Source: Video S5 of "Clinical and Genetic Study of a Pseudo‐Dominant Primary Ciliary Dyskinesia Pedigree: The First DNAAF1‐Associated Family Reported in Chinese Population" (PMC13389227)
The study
The authors examine a Chinese family with several members who have PCD, an inherited disorder of motile cilia. They combine exome and Sanger sequencing with chest imaging, nasal nitric oxide, electron microscopy and high-speed video of nasal cilia.

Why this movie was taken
It records nasal cilia from the husband (II:1) of the first patient studied. He has no PCD diagnosis and carries one altered copy of DNAAF1, a gene needed to preassemble ciliary dynein arms. It is a single greyscale view with no fluorescent marker or colour code visible. Frame rate, playback speed and scale are not stated; the file has 165 frames.

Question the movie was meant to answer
Do the nasal cilia of this person move, and if so, with what kind of motion?

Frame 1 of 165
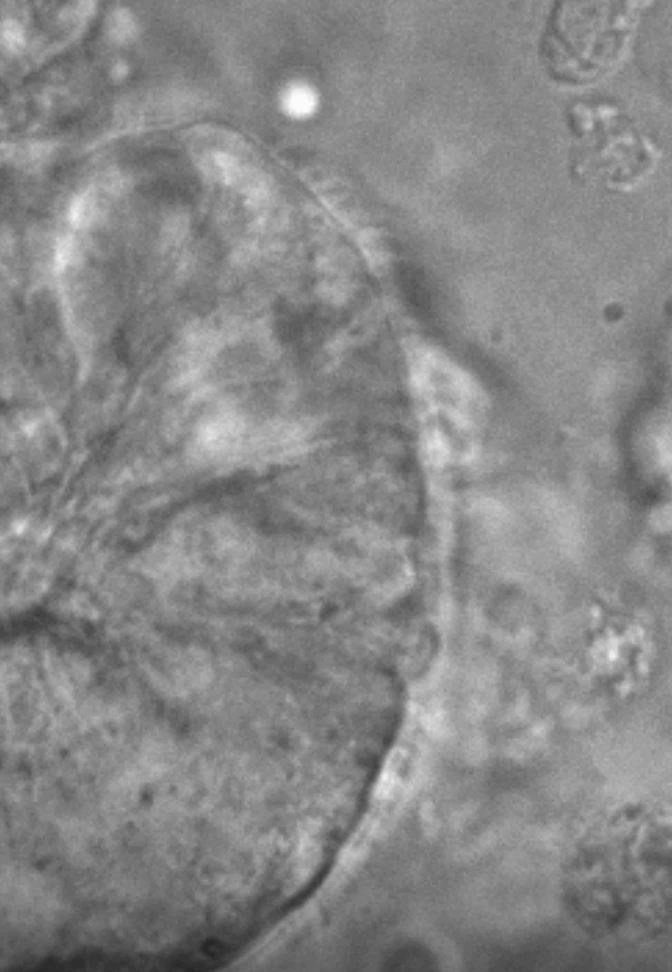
This is a clump of nasal epithelium brushed from the airway, its cells still joined side by side with their apical membranes facing the surrounding fluid along one curved edge. Multiciliated cells normally carry hundreds of motile cilia there, each built on a 9+2 microtubule axoneme. Dynein arms fixed to the outer doublets use ATP to slide them against one another, and the axoneme turns that sliding into bending. A healthy cilium makes a stiff power stroke and a curled recovery stroke, and neighbours beating in sequence push mucus along. DNAAF1 acts earlier, in the cytoplasm, helping dynein arms assemble before they enter the cilium. Losing both copies typically leaves cilia without arms and immotile; this man keeps one unaltered copy, so the recording asks whether that is enough for beating.

The tissue looks intact, with a continuous apical border and elongated cells converging toward the interior. Fine, slanted projections along the upper flank are cilia, so ciliogenesis has occurred; farther along, the border carries a paler, poorly resolved layer that is probably cilia, blurred by motion or lying out of focus. Granular rounded cells, probably shed or inflammatory, float nearby. One frame cannot tell beating from stillness, so motility remains open.

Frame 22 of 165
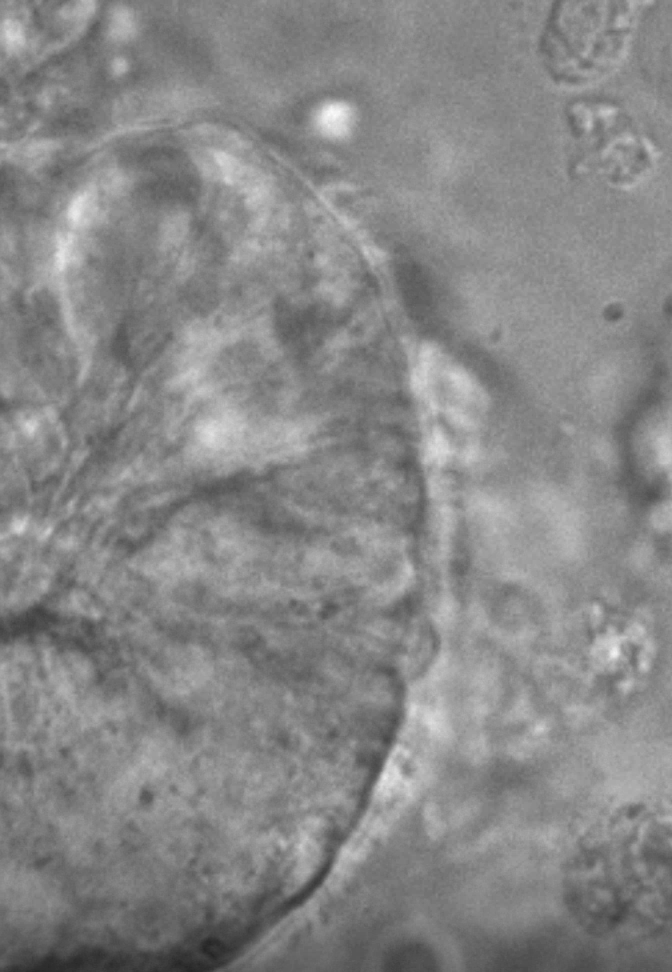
The cilia on the upper flank are beating. Their slanted shafts reach far out from the apical membrane at one moment, lie lower along it at others, and by now a few show as curved strands close to the surface, while the membrane and the cells beneath stay in place. The pattern resembles itself best about six frames later. Changing bends on a fixed base point to active axonemal sliding rather than tissue drift, so at least some dynein is probably assembled and working, as expected if one unaltered DNAAF1 copy suffices. The tuft just below this flank also cycles, about every five to six frames, so it holds beating cilia.

A bright particle just off the tip is carried down the flank, away from the tip, by about its own width. It moves in pulses, at frames 5–7, 10–13 and 16–18, with pauses or small slips back between. Steps spaced like the beat fit repeated ciliary strokes pushing the fluid. The granular cells farther out do not travel, though the one facing the middle of the border trembles slightly. Absolute beat frequency and stroke shape cannot yet be judged.

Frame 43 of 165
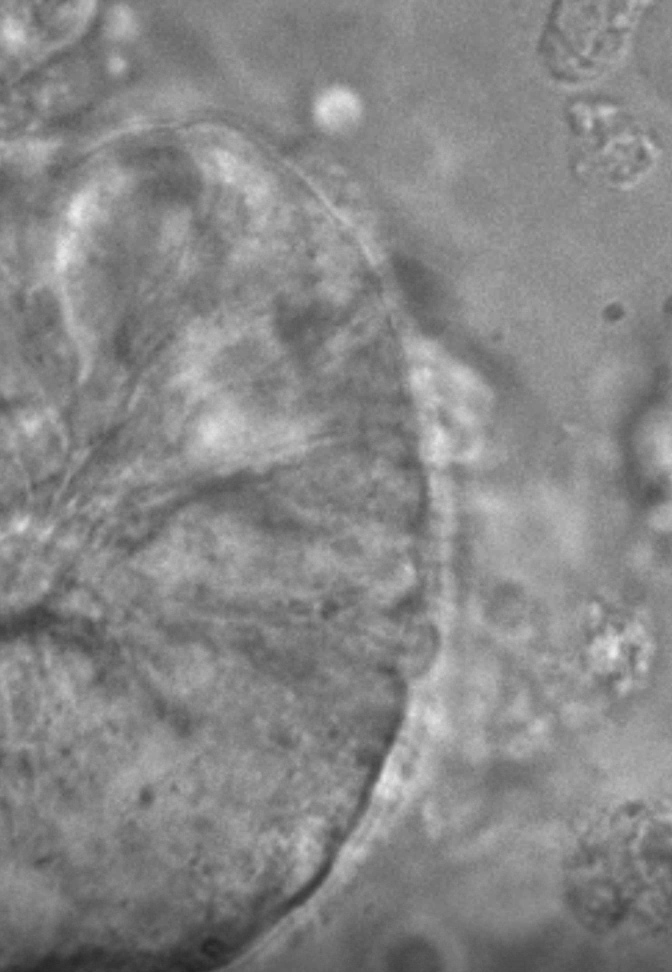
The cilia on the upper flank keep cycling rather than making one isolated movement. Fine strands stand off the apical membrane, sink into a low, indistinct fringe by frame 29, stand out again at 33, lie low at 36 and reappear at 39. The membrane beneath holds its position, so the axonemes are being bent repeatedly. That fits dynein activity switching between opposing sets of doublets, the accepted basis of reversing bends, and it argues against passive swaying. The cycle takes about six frames, but without a frame rate this gives no beat frequency in hertz, and power and recovery strokes cannot be separated from shape alone.

The particle off the tip makes little headway, moving outward by about a quarter of its width and softening as if changing depth. It still rocks to and fro along the flank, for example down it at frames 38–40 and back by 42–43, so the fluid around it is probably still being stirred even though it is no longer carried along. The tuft below keeps rearranging at a similar rhythm, so its cilia are beating too.

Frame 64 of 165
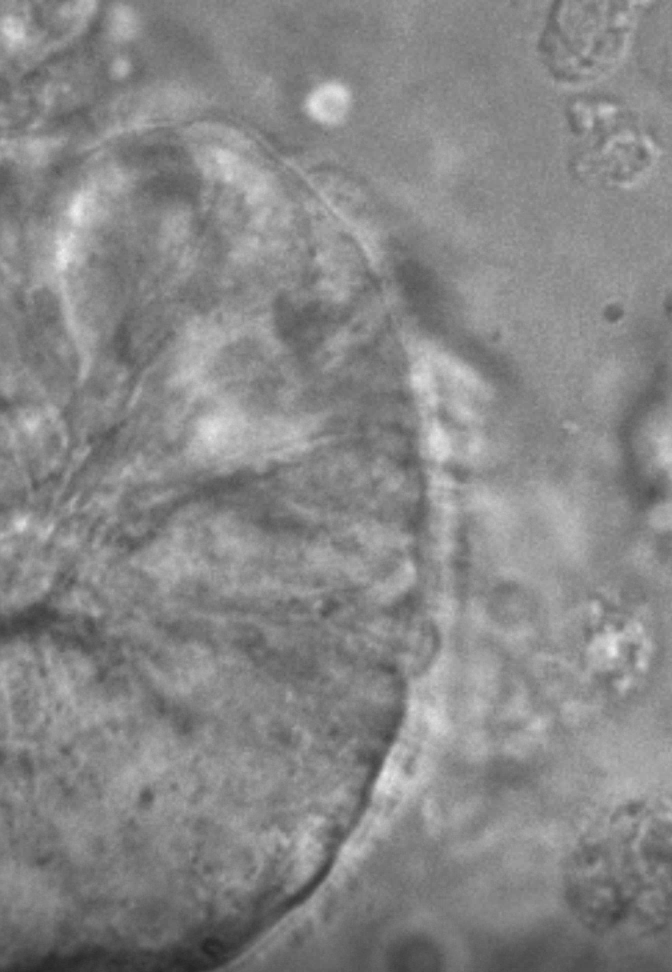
The cilia on the upper flank are beating with a regular rhythm. Shafts stand out on the lower part of this flank at frame 53 and again at 59, and the low, faint states fall between them, so one beat takes about six frames. Such regularity points to dynein activity switching sides reliably along the axoneme.

The shafts also bend. At 53 strands crowd the lower part of this flank, and at 64 one arches over the surface nearer the tip. The bend may reach different cells at different times, as in a metachronal wave. Neighbouring points do lag slightly toward the tip, but a cilium sweeping back toward the tip would look the same, so a wave is not established.

The tuft below this flank keeps its own steady beat of five to six frames, making motile cilia there clear. The free particle rises a little from the surface and then sinks back, drifting tipward by about a quarter of its width. At this distance, roughly two ciliary lengths above the membrane, it is no longer carried down the flank, so steady transport remains unproven.

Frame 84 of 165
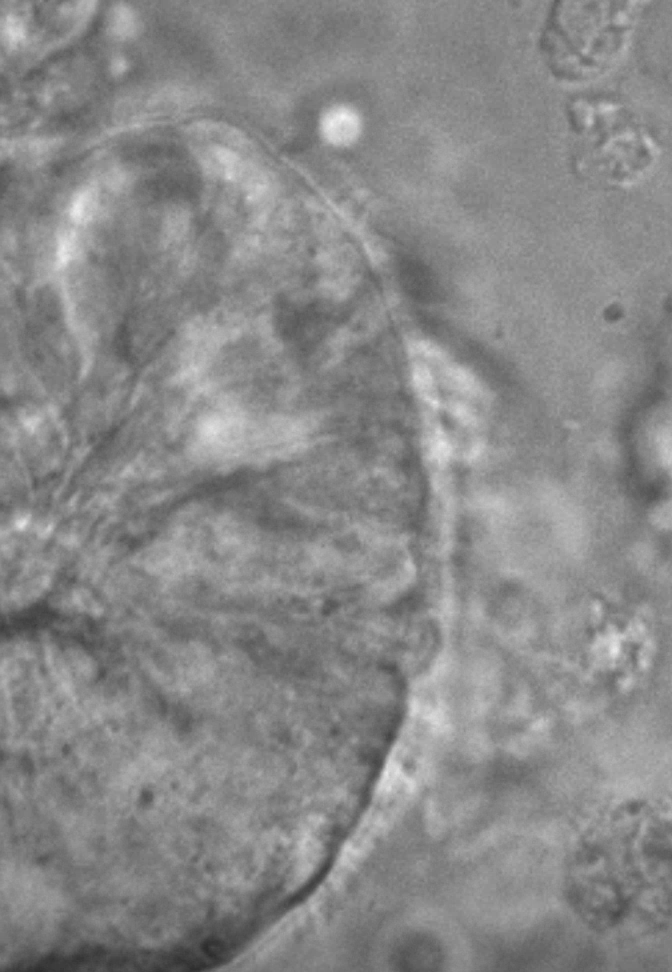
The cilia on the upper flank keep beating without a visible pause, and their strokes again appear to push fluid along the surface. Strands arch close over the surface at frame 64, stand off as fine slanted shafts at 67 and 68, and form a curved, mottled fringe again at 71. Similar curved strands return at 76–77 and again at 82–83, keeping a cycle of about six frames. Axonemal dynein is therefore probably still switching sides reliably, which fits one unaltered DNAAF1 copy supplying enough assembled arms.

The tuft below resolves into crossing strands whose arrangement shifts at nearly the same rhythm.

The free particle sinks toward the flank and hardly moves along it until frame 74. It then jumps down the flank at 74–76 and again at 79–81, slipping part of the way back between, and ends about three-quarters of its width farther from the tip. Abrupt forward steps one beat apart, with weaker returns, are what a strong power stroke and a weaker recovery stroke would produce. This favours ciliary pumping down the flank over slow background flow, and the granular cells still do not travel.

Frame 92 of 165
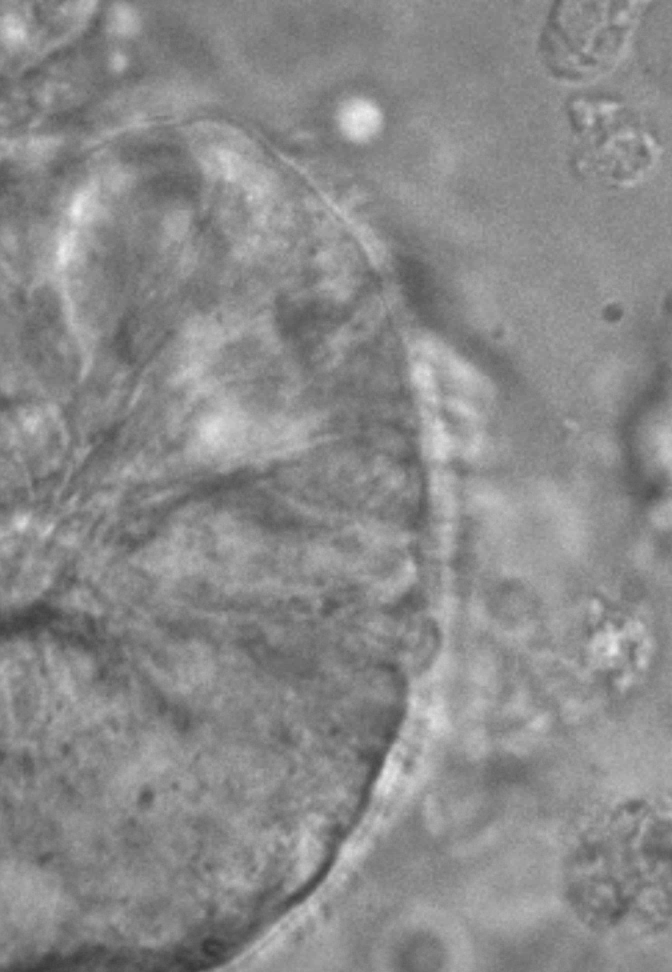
The cilia on the upper flank complete a little more than one full beat here, and consecutive views show its order. Crossing, nearly upright shafts at frames 84 and 85 give way by 86 and 87 to shafts leaning down the flank, then to curled arches close over the membrane at 88 and 89. Slanted shafts return at 90 and 91, and by 92 and 93 the early states are coming round again. This matches a cycle of about six frames, and following it frame by frame makes a hidden faster beat unlikely. The quick change between 85 and 87 is probably the power stroke, directed down the flank. The arches that follow, with their strands creeping tipward over several frames, are probably the recovery stroke, in which curling reduces drag.

Strands become distinct at the lower flank first and near the tip last. That could be a metachronal wave travelling tipward, but the tipward recovery sweep of each cilium would give the same local delay.

The particle jumps down the flank between 85 and 87, about half its width, the next step after a beat-long interval, then lifts away from the surface. A power stroke probably drove it.

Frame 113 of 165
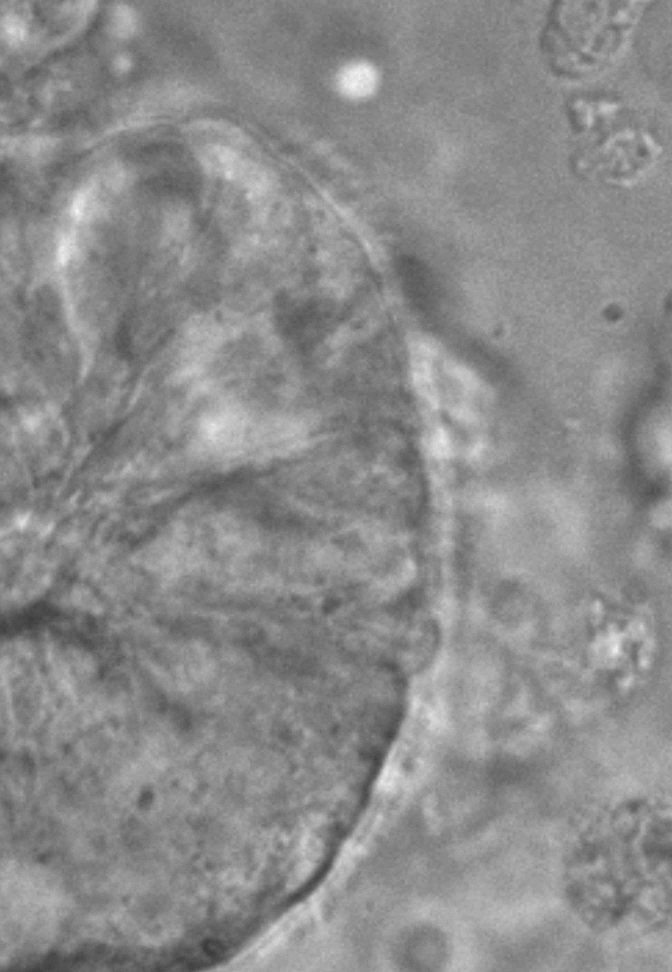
The cilia on the upper flank are still beating without a pause, at about six frames a beat, while the particle they had been pushing now leaves the layer of fluid close to them. Slanted shafts stand off the apical membrane at frames 95, 101 and 109, with lower or curved fringes between, as at 98–99 and 105–106.

The free particle moves about one full width, rising from roughly two to nearly three ciliary lengths above the membrane and swinging back over the flank, so it ends no farther from the tip than it began. The rise comes in small pulses, near 93, 97–99, 104–105 and 110, spaced about like the beat, and they weaken with height. Fluid driven down the flank probably turns outward here and curls back, so strokes are still felt at this distance although the net direction has changed. One particle cannot establish mucus clearance.

The tuft keeps rearranging its strands at a rhythm of five to six frames, so dynein-driven bending is not confined to the upper flank.

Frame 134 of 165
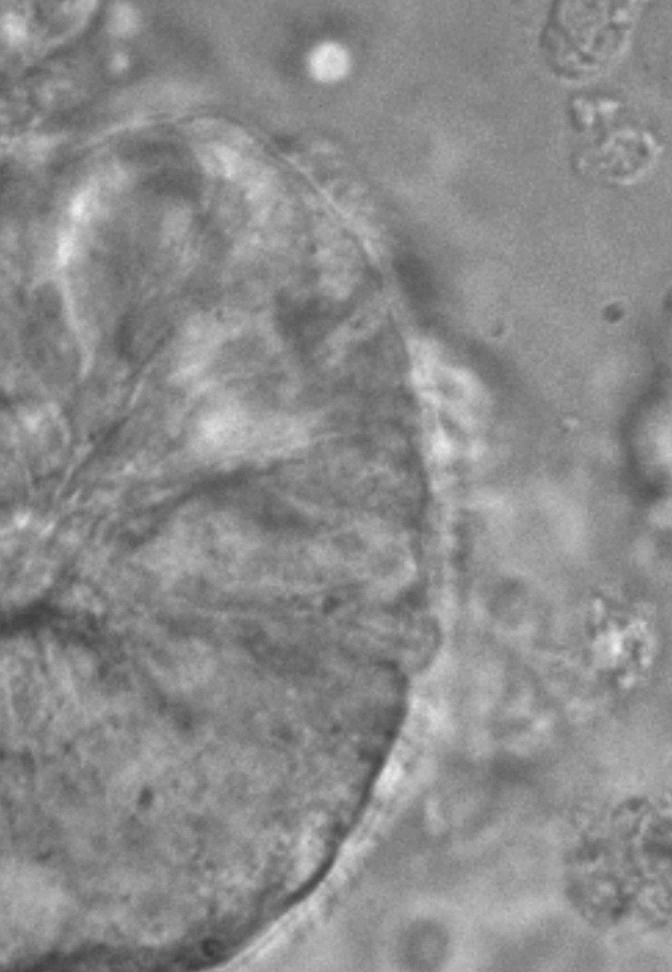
The cilia on the upper flank are still cycling, so axonemal dynein shows no sign of stalling. Slanted shafts stand out at frames 115–116, 121–122, 127–128 and 132–133, with low or arched fringes between, so the beat still takes about six frames. The match between successive beats is only partial and fades over two or three of them. Cells in this strip probably run at slightly different rates, or come into focus at different phases.

The free particle travels back toward the tip by about its own width, more than two and a half ciliary lengths above the membrane, while the granular cells do not travel. Its motion is now more even, without large stroke-linked steps, and runs opposite to the down-flank swing I took for the power stroke. This need not overturn that direction. Close to the surface the particle stepped down the flank, and far from it the particle returns, as fluid would in a local eddy whose inner limb is driven by the cilia. Background flow could also carry it.

The tuft's internal strands keep shifting at the beat rhythm, consistent with continued beating there.

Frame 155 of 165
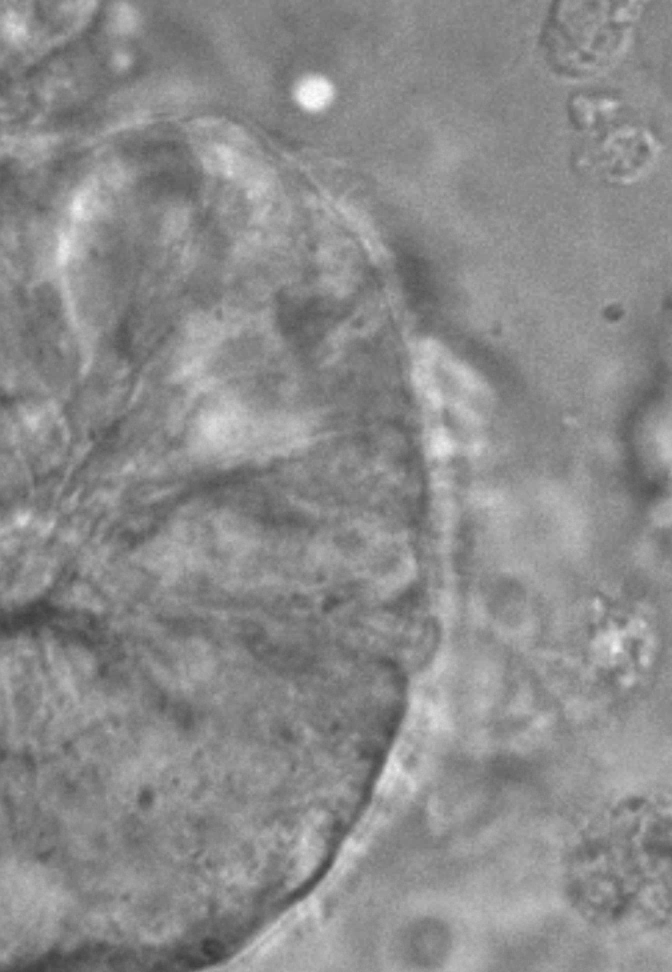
The cilia on the upper flank are still beating, and the fluid they stir circulates near the tip rather than streaming away. The free particle first continues its slow drift toward the tip. It then turns at about frame 143 and approaches the apical surface by about its own width, coming down mainly at 147–150 and 153–156. Because the granular cells do not travel with it, the whole field has not shifted. With the earlier rise and return it has now gone nearly round a closed loop: down the flank near the cilia, outward, back tipward farther away, and in again. That fits a local eddy, with fluid drawn in to replace what the strokes sweep along, though settling or background flow could contribute; the particle also sharpens, so its depth is probably changing. Movement down the flank therefore cannot be read as lasting clearance.

Slanted shafts stand out at 137–138, 143–144 and 150–151, with mottled or low fringes at 141 and 148, again about six frames apart. Continued bending still argues that enough dynein is assembled here.

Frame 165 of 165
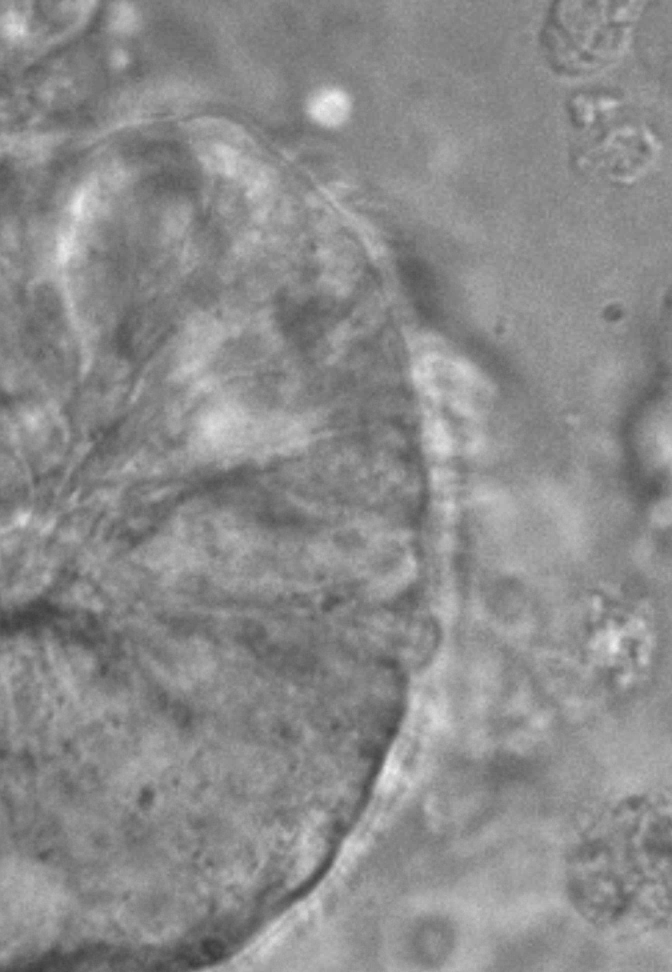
The upper-flank cilia are still beating as the recording ends, and the down-flank swing again looks like the power stroke. Curled strands arch outward near the tip at frames 157 and 158, then by 160 the shafts lean down the flank. In that same step the free particle, back near the surface and until then nearly still along the flank, jumps down the flank and slightly toward it. It slips back a little, then moves down again from 162 to 165, covering a little over half its width overall. Whenever it has come within about two ciliary lengths of the membrane it has stepped this way, which supports a down-flank stroke, though a single particle leaves room for other flows.

The arch near the tip returns at 163–164, again about six frames after the last, so the beat has not sped up or slowed noticeably.

So this man's nasal cilia do move, with repeated bending, which fits one unaltered DNAAF1 copy supporting enough dynein assembly. The movie shows motion, not dynein itself, and without a frame rate it cannot establish a normal beat frequency or effective mucus clearance.

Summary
Multiciliated nasal cells bear motile cilia on their apical surface. Dynein arms, preassembled in the cytoplasm with the help of DNAAF1, slide the axoneme's outer doublets and so bend each cilium. In this brushed epithelial clump, cilia on the upper flank beat throughout the recording while the cells beneath kept their shape and the whole field drifted only slightly. The dominant beat took about 5.7 frames, with a weaker rhythm near 7, and did not change noticeably from start to end. Frames 84–92 gave the clearest sequence: shafts swung quickly down the flank, curled close to the membrane, then returned more slowly toward the tip. The tuft below beat most regularly, every 5.6 frames or so. The border farther down also moved, more weakly and with mixed rhythms. A free particle circled near the tip: down the flank in beat-spaced steps when close to the cilia (5–18, 74–87, 159–165), outward by 113, tipward to about 143, then in again. This fits ciliary stirring with a local return flow, not proven mucus transport.

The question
Yes, the nasal cilia of this man move, and their motion is repeated, rhythmic, active bending. The movie answers the first part clearly: ciliary posture changes cyclically in every interval above stable cells. In the relatives' recordings, by contrast, the borders of III:1 and III:2 show no rhythmic movement, and those of II:2 and II:3 only scattered, slower patches (about 13 frames a cycle, if frame rates match). It answers the second part partly. A fast down-flank swing followed by a curled, slower recovery is likely, and the particle's steps support that direction, but full waveform and coordination remain uncertain. No frame rate means no beat frequency in hertz. Patients with DNAAF1 truncated on both copies can have completely static nasal cilia (PMC5886296), so this beating is consistent with one unaltered copy supporting enough dynein assembly. The movie does not measure dynein or prove normal clearance.

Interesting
First, the lower border does not beat like the flank and tuft: movement there is weaker, and one patch cycles only about every ten frames. That could mean locally slowed cilia, damage from brushing or mucus load, but focus and viewing angle may contribute. Confidence is good that it moves, low for the cause; refocusing along the border, then staining cilia and DNAH5, would test it.

Second, the free particle's direction depends on its height: down the flank within about two ciliary lengths of the membrane, tipward beyond that. A granular cell facing the middle of the border also rocks in place at the beat rhythm, about 5.6 frames. Cilia probably drive a small eddy around the curved clump. Confidence is moderate, since this is one particle making about two loops. Tracking many beads, with and without a reversible dynein inhibitor, would separate ciliary from background flow.

Third, the flank shows two close rhythms (about 5.7 and 7 frames) while the tuft shows one, and neighbouring points on the flank lag slightly toward the tip. Adjacent cells may beat at different rates, and a tipward wave opposing a down-flank stroke would be antiplectic, the type models find most efficient for transport (PMC5845650). But the lag does not hold over longer distances, and the recovery sweep could mimic it, so confidence in a wave is low. Calibrated high-speed imaging with kymographs at several positions, compared with non-carrier controls, would test both timing and any carrier effect.

